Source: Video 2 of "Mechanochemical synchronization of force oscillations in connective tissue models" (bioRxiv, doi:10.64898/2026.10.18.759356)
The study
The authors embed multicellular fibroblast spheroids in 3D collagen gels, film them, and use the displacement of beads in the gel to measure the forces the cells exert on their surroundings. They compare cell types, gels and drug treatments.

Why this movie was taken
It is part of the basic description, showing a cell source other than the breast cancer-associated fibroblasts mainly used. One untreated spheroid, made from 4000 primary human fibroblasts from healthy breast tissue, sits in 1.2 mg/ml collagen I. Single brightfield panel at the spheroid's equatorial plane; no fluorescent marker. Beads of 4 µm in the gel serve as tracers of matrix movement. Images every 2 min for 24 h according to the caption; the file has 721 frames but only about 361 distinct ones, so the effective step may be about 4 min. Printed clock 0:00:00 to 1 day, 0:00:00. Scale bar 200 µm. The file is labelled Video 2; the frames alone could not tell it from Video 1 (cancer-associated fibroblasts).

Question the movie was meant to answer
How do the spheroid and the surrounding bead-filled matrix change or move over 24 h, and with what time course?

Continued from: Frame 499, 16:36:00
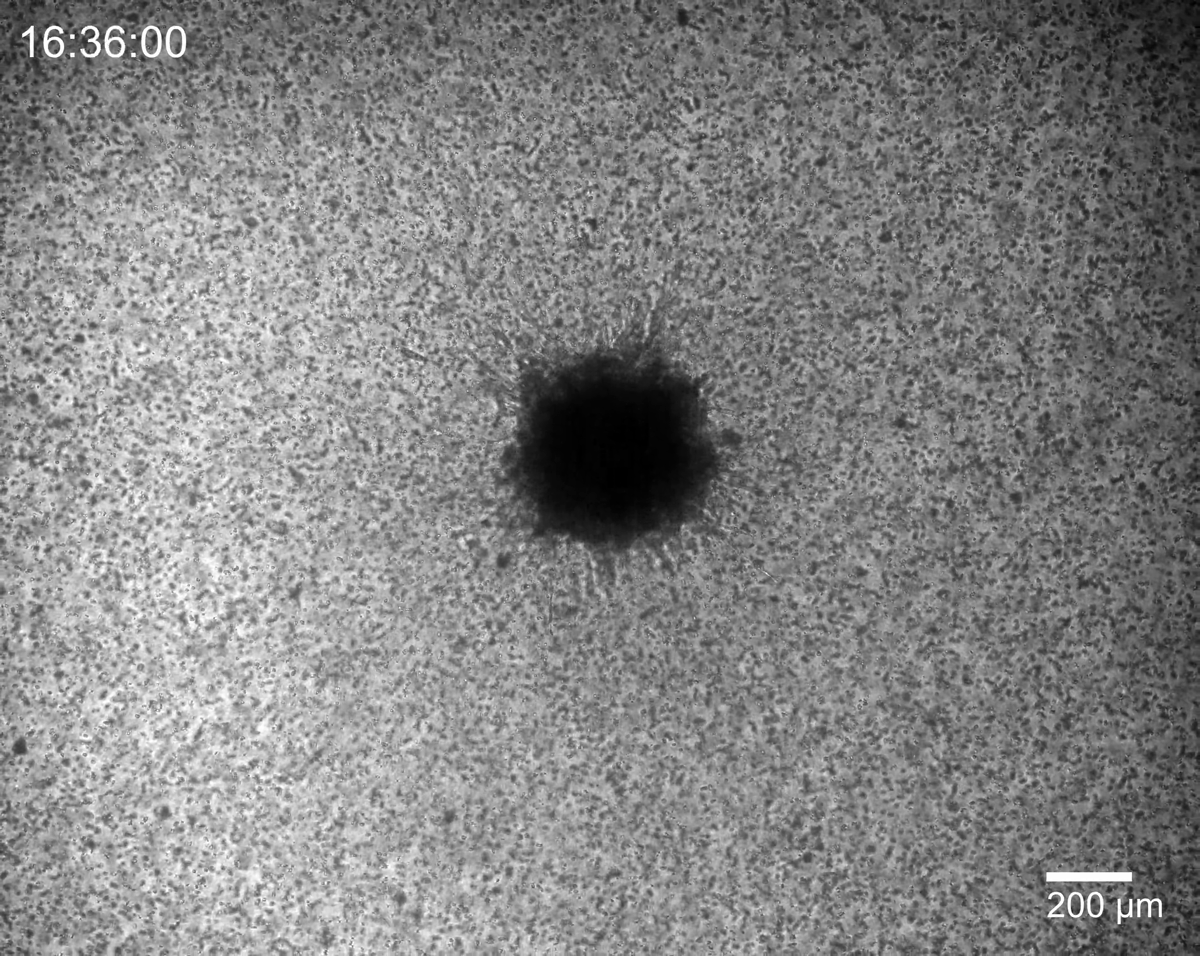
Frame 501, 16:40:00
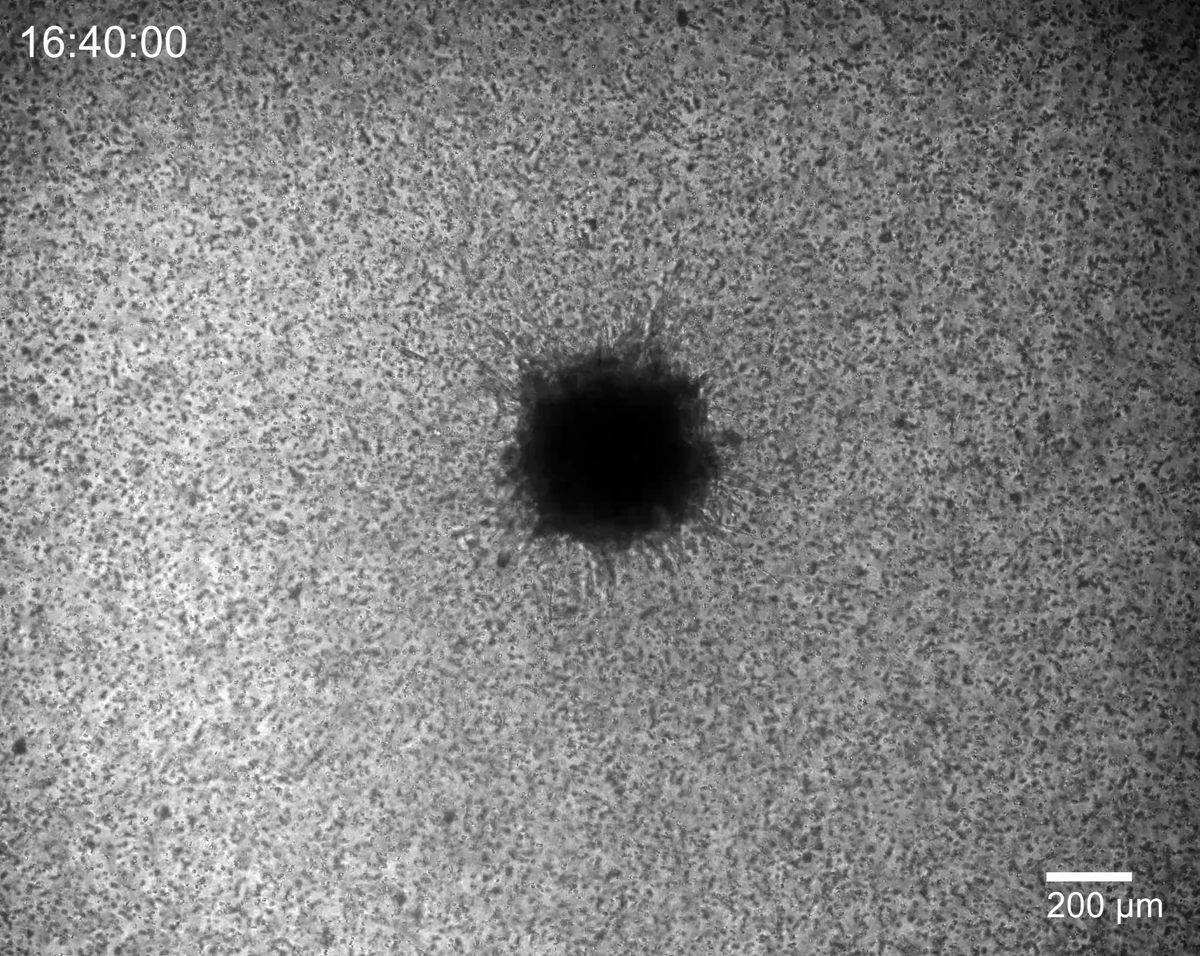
The fibroblast collective has not measurably changed in these four minutes. At the recent pace of about 4 µm per hour, contraction should move the matrix only a few tenths of a micrometre, and the beads near and far show no more than that, so the cells neither release nor suddenly tighten their grip on the collagen.

Strands, bulges and beads look crisper across the whole field, but this sharpening comes from a refresh of the video compression and says nothing about the cells. The dense body keeps its width and its opaque core its size, so there is neither compaction nor sudden sprouting. The clearer detail does show that the ragged rim is semi-transparent, probably thinner layers of rim cells and gathered matrix around the thick ball. The spindle-like segment on the upper left stays put, still without proof of detachment.

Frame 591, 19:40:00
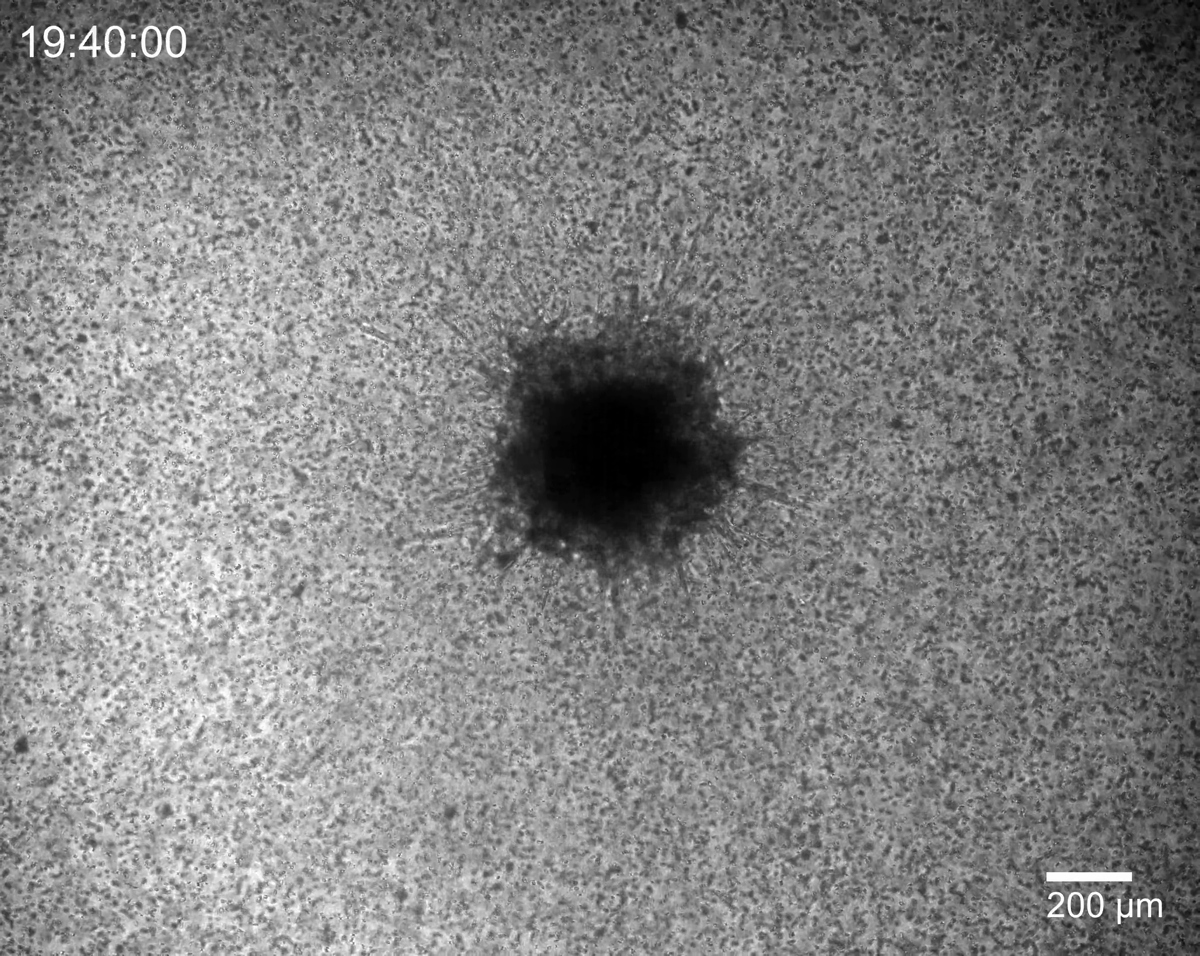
The fibroblasts are now moving outward in number, while net inward movement of collagen slows. The semi-opaque fringe spreads steadily, carrying the ragged rim out by tens of micrometres on several sides, and the opaque core becomes slightly smaller. This gradual change probably means surface cells are leaving the thick ball for a thinner invasive layer, though slow focal drift could contribute. At the lower left, the rim has reached a particle that previously lay outside it.

The spindle-like segment on the upper left, if the same structure, now lies roughly 80 to 100 µm farther out, against the matrix flow. That supports a migrating leader cell rather than passive collagen, although a fine tether may remain. Strands also lengthen on the lower left and right, while one on the underside extends and then fades.

Most trackable particles move in only about 5 to 10 µm, less than in the earlier three-hour intervals. Stiffened collagen, or cells spending their traction on migration, could explain this. The pull is also uneven in time: around 17:28, 17:40 and 18:00 the matrix moves outward by about 0.3 to 0.4 µm, mainly above and to the left, and each release is regained within minutes. These closely spaced pulses probably come from part of the collective rather than all of it.

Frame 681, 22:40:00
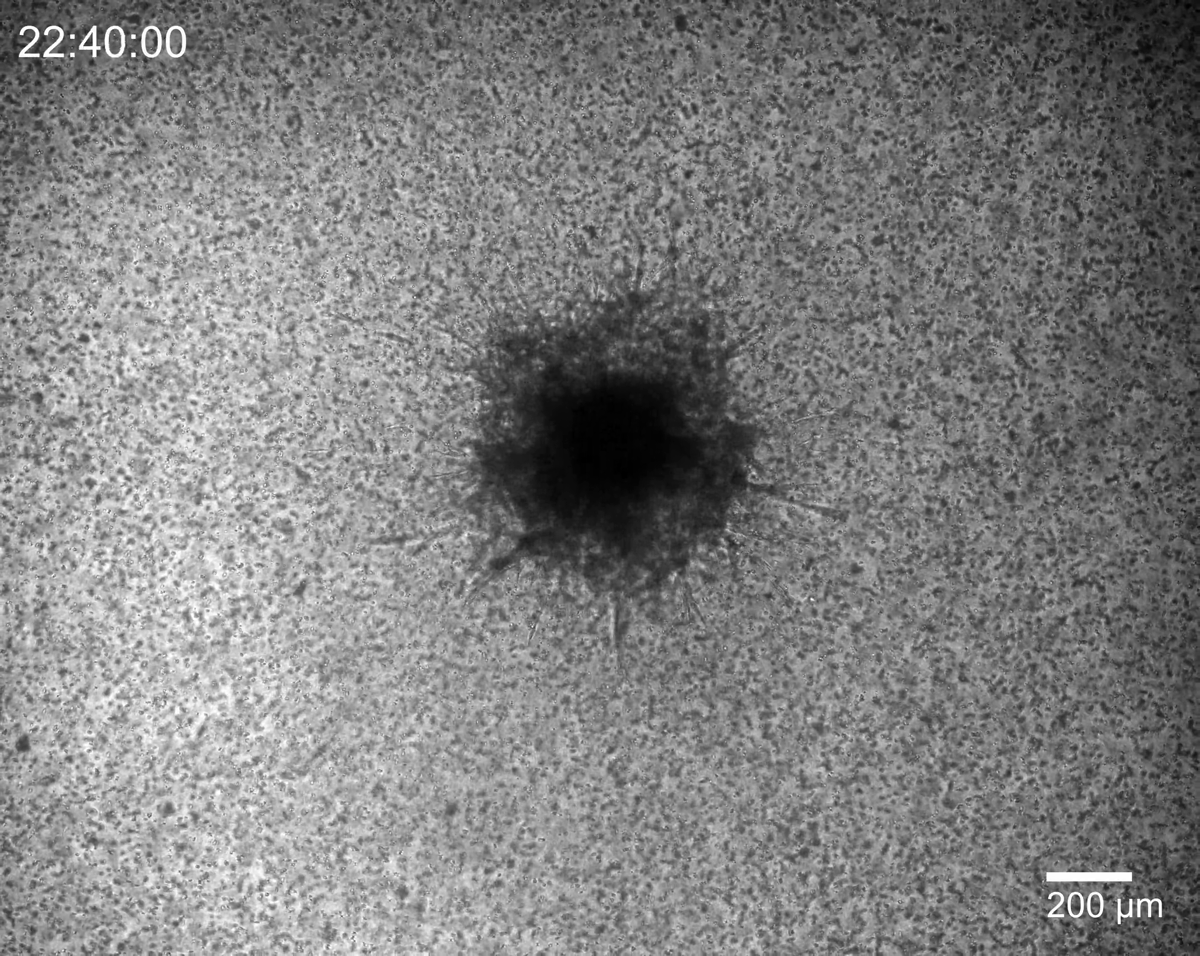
The fibroblasts are now spreading outward more than they draw the gel in. The semi-opaque fringe advances roughly 40 µm on most sides while the opaque core shrinks and its surroundings let more light through. The change is gradual and shows no sudden shift in bead texture, so it supports cells dispersing from the thick ball better than a focus jump, though slow focal drift remains possible.

Several invasive strands advance together. One on the lower right darkens and its tip moves out about 100 µm, the lower-left strand gains some 70 µm, and a stout, refractile extension on the underside becomes prominent from about 21:00. Their thickening probably means cell bodies are following leading processes along aligned collagen; most remain rooted in the fringe. The upper-left spindle's tip creeps about 80 µm farther out, and from about 21:40 a gap separates it from a second spindle-like segment behind it. They may be two cells in file on one collagen track, or one long cell with a thin middle.

Trackable particles move in only about 5 µm. A small release of about 0.3 µm near 20:56 is regained by 21:00, so the fibroblasts still hold the gel under live tension, probably close to a balance between traction and stiffened collagen.

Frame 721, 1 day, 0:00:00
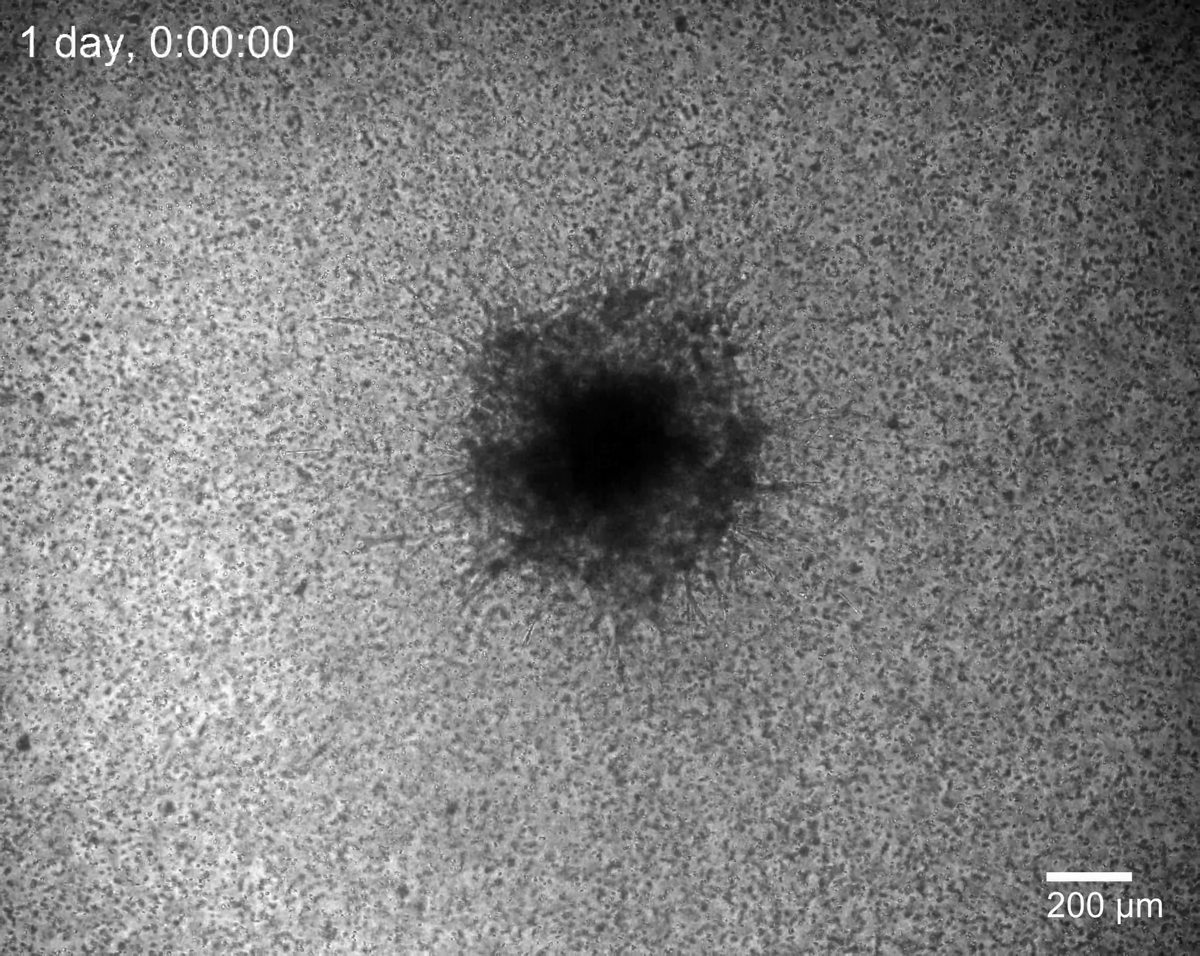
The fibroblasts end the day still dispersing outward while the collagen they have loaded stays nearly stationary. The fringe gains another 15 to 30 µm on several sides, most clearly on the left and underside, while the opaque core changes little. Trackable particles move in no more than about 3 µm and do not recoil, not even in the small pulses seen earlier. The cells therefore probably still hold the gel under tension, although displacement alone cannot separate steady traction from permanent remodelling of the collagen.

The invasive strands continue to turn over. The lower-left strand's tip advances roughly 30 µm. The long lower-right strand fades from its inner part first, leaving its outer segment in place at 23:40, so a cell may have separated or the strand left the focal plane; fine spikes fan out nearby. The stout underside extension also fades. On the upper left the front spindle persists, its slender tip about 30 µm farther out and about 350 µm beyond the fringe, while the segment behind holds its place; detachment remains unproven.

Over 24 hours, then, matrix contraction came first and was fastest early, occasional brief releases interrupted it from 6:40, and protrusion and collective outward spreading followed as it slowed.

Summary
Fibroblasts packed into a spheroid probably grip collagen fibres through integrins and pull with myosin, so linked fibres carry the load far into the gel. Pulling began within the first half hour, before any protrusions were distinct, and moved matrix fastest in the first 1.5 hours. It continued from 6 to 15 hours at a lower, fairly even rate of about 6 µm per hour, while the spheroid did not shrink. From 6:40 the collective now and then let the gel recoil and re-tightened within minutes; the largest release, at 9:24 to 9:32, sent matrix outward by about 3.5 µm on every side. Surface cells extended spikes from about 4 hours, and these lengthened, shortened and thickened into strands by 15 hours. After about 15:00 inward flow weakened, and the dense body spread into a ragged, semi-opaque fringe, probably cells leaving the thick ball together with gathered collagen. The whole mass was about 350 µm wide at the start and about 700 µm by 24 hours.

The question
The movie answers the description clearly for the matrix and partly for the cells. Matrix moves inward from all sides. A particle starting about 280 µm to the right of the spheroid travels about 115 µm by 9:00 and 160 µm by 15:00; distant ones move only about 5 to 10 µm between 19:40 and 24:00. The time course is fast early, then sustained, then nearly flat, with irregular brief recoils near 6:40, 7:28, 9:30, 15:36, 17:28, 17:40, 18:00 and 20:56. Apart from the one at 9:30 these are under 1 µm. In the companion movie of cancer-associated fibroblasts, recoils of several micrometres recur about every 24 minutes from the first hour, so this healthy spheroid pulses far more rarely and weakly. Comparing 9:00, 15:00, 19:40 and 24:00 shows protrusion and then outward spreading. Displacement alone does not give force, and one spheroid of each kind cannot show variability.

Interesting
First, the recoil near 9:30 reaches all sides within the same few minutes and is nearly as large 1 mm away as beside the spheroid. Many cells therefore probably lost and regained tension together, and part of the displacement is live tension rather than permanent remodelling. What coordinates them is not visible, and for a single large event an outside disturbance cannot be excluded. Calcium or myosin imaging at shorter intervals, in several healthy spheroids, would test it.

Second, displacement fades slowly with distance: by 15:00 it is roughly 115 to 160 µm at about 450 µm from the spheroid's centre but still about 70 µm at 1.4 mm. A linear elastic gel would give a fall with the square of distance, and fibre buckling with strain stiffening is known to flatten it (PMC7192581). I am moderately sure; gel boundaries could contribute. Bead tracking in larger gels, beside fibre imaging, would test it.

Third, spreading grows as inward flow fades, and a spindle-like structure on the upper left advances against the matrix flow, suggesting a leader cell on aligned collagen. Cells may shift traction into migration, or the gel may simply have stiffened. The sequence is fairly sure, the cause is not. Blocking myosin at 10 and 22 hours and measuring recoil would separate held tension from remodelling, and sparse membrane and nuclear labels would show whether the leader is detached.

